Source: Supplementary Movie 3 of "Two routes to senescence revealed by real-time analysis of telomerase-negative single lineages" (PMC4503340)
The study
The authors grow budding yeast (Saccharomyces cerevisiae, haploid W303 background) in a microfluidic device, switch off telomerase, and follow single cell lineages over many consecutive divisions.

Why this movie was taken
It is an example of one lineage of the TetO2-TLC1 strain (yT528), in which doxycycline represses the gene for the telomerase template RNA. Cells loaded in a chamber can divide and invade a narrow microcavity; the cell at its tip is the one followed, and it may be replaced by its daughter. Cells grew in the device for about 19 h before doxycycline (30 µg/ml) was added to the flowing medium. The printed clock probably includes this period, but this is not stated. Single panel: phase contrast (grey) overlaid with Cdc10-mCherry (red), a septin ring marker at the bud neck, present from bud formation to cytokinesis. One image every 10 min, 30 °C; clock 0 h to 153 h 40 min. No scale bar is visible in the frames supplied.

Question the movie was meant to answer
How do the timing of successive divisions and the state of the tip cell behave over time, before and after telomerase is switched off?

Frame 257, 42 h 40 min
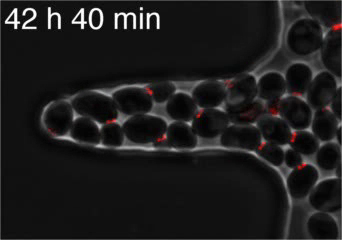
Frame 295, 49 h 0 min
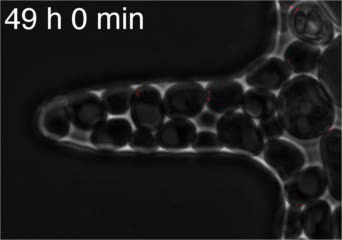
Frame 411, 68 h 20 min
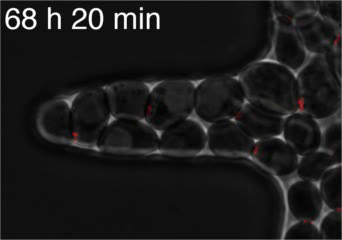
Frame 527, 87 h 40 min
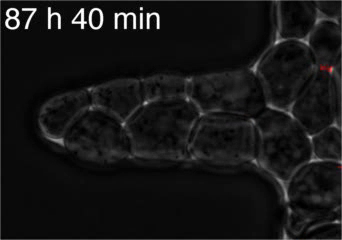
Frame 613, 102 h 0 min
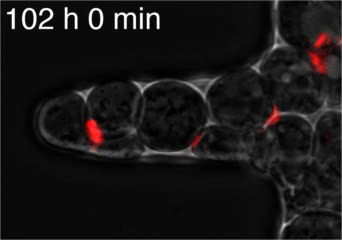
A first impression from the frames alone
Consecutive long budded phases, each ending in division, then one near-normal cycle. Seen: tip budded phases last about 3 h (from 66 h 40 min), over 5 h (from 70 h 20 min) and nearly 6 h (from 76 h 40 min). Each ends in ring loss, and a new ring follows within about an hour. The next budded phase is near normal (83 h to 84 h 20 min). Known: a checkpoint hold at G2/M lengthens the budded phase, and cells can adapt or repair. Inference: the lineage passed through reversible stress over several generations, not a smooth slowing. This is the movie's clearest answer to its question, although similar non-terminal arrests have been described elsewhere.

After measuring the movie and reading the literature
Yeast lineage divides through several long stalls
In one movie, the yeast lineage at the tip stalls with a bud for about 3.3, 5.7 and 6 hours in three successive cycles after telomerase is switched off, divides each time, then completes one cycle of about 2 hours; this is the behaviour the paper itself reports as "type B".

What cannot be tested comes first. This movie has no nuclear, Rad52 or Rad53 signal, and the paper supplies no second type B movie. Cause and mechanism below are inference; the claim covers one lineage.

The first reader's timing holds. The tip lineage carries a bud from 66:40 to about 70:00, 70:20 to about 76:00, 76:40 to about 82:40, and 83:00 to about 84:40, each within about 20 min. So 3 of 3 claimed long budded phases are there (about 3.3, 5.7 and 6 h), each followed by ring loss and rebudding within 20-40 min. The next cycle takes about 2 h, below the 150 min used for long cycles. Earlier in the same movie, 0 of 14 linked tip rings last 180 min; the linker breaks tracks, including the third long phase, so this count is only supporting.

The refutation offered, that the rings belong to neighbours, fails. In 4 of 4 cycles the ring starts at the dead-end side of the tip cell and moves inward as the bud fills the tip. A stalled mother gives a daughter that stalls again, which excludes mother-cell ageing.

Two parts need changing. Long cycles began earlier, mixed with one of about 2 h (less certain). And recovery is one cycle only: another cell or bud then takes the tip, the picture darkens across the field, and the next tip bud, from 94:20, was not seen to divide. The window could equally be the entry to terminal senescence with one short cycle inside it. "Reversible stress" is therefore only partly supported.

The best explanation is the authors': telomere damage delays cells through Mec1, and they divide by adaptation or after repair. Their data support it across lineages (Supp. Fig. 9b; Fig. 6e), although scattered long cycles persist without Mec1 (Fig. 5a). A chamber-wide cause is less likely, as 2 of 25 chamber rings in the window last 180 min (an underestimate), but 3 of 15 other cavity rings do, as relatives might. Of three other movies only the type A one could be timed; its tip rings last 20-70 min until about 72 h, then it stalls and dies.

The source already reports this: the caption calls the movie type B, the text describes successive long cycles and return to normal cycling, and Figs 2c, 3a and Supp. Figs 5 and 9b plot it. PMC8502270 models such series. Only exact times are added. Septin-ring growth in the stalls is weakened because chamber rings enlarge too.

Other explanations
1. Rings of different neighbours: about 2%. Against: tip-end tracking in 4 of 4 cycles.
2. Entry into terminal senescence with one short cycle inside it, rather than an early non-terminal run: about 45% as a classification, compatible with the same damage cause. For: budded phases 3.3, 5.7, 6 h, large granular cells, only one short cycle before the last arrest. Against: the authors' type B label; an earlier mix of long and 2 h cycles.
3. Chamber-wide stress, crowding or doxycycline: about 8%. For: 3 of 15 other cavity tracks in frames 400-509 also reach 180 min, though close relatives; a field-wide brightness step comes at 86:20. Against: only 2 of 25 chamber tracks do, median 60 min (underestimates); no brightness step in 66-84 h; WT lineages lack runs.
4. Mother-cell ageing: under 2%. The follower is a new daughter in each long cycle; Supp. Fig. 1b legend agrees.
5. Failed cytokinesis or ring fading read as division: about 5%, mainly cycle 2. Against: new bud and ring within 20-40 min.

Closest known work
PMC4503340 (source, opened): nearest; the same movie and phenomenon. Left as new: only the exact times of these cycles. PMC8502270 (opened by passages): first non-terminal arrests are often consecutive, geometric law, adaptation until repair; same phenomenon in many lineages, no single-lineage ring timing in the passages read. PMC13168691 (opened by passages): restates types A and B, cites adaptation for consecutive prolonged cycles; different telomere system. PMC6295172 (Coutelier 2018): not openable, known only through citations. PMC5093138 (septin review): abstract only.

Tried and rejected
Monotonic slowing over generations: rejected, a cycle of about 2 h (60:00-62:00) lies among long ones. Reading 84:40-94:20 as a 9 h unbudded arrest: rejected, tip cell changes and a field-wide brightness step coincides. Splices in 401-507: none found in frame differences. Matching the movie to one row of Supp. Fig. 5: not possible by eye. Ring timing in Movie 4: too weak. Septin-ring growth as a tip-specific finding: weakened, chamber rings enlarge too. Automatic linking for cycle 3: failed on a ring jump.

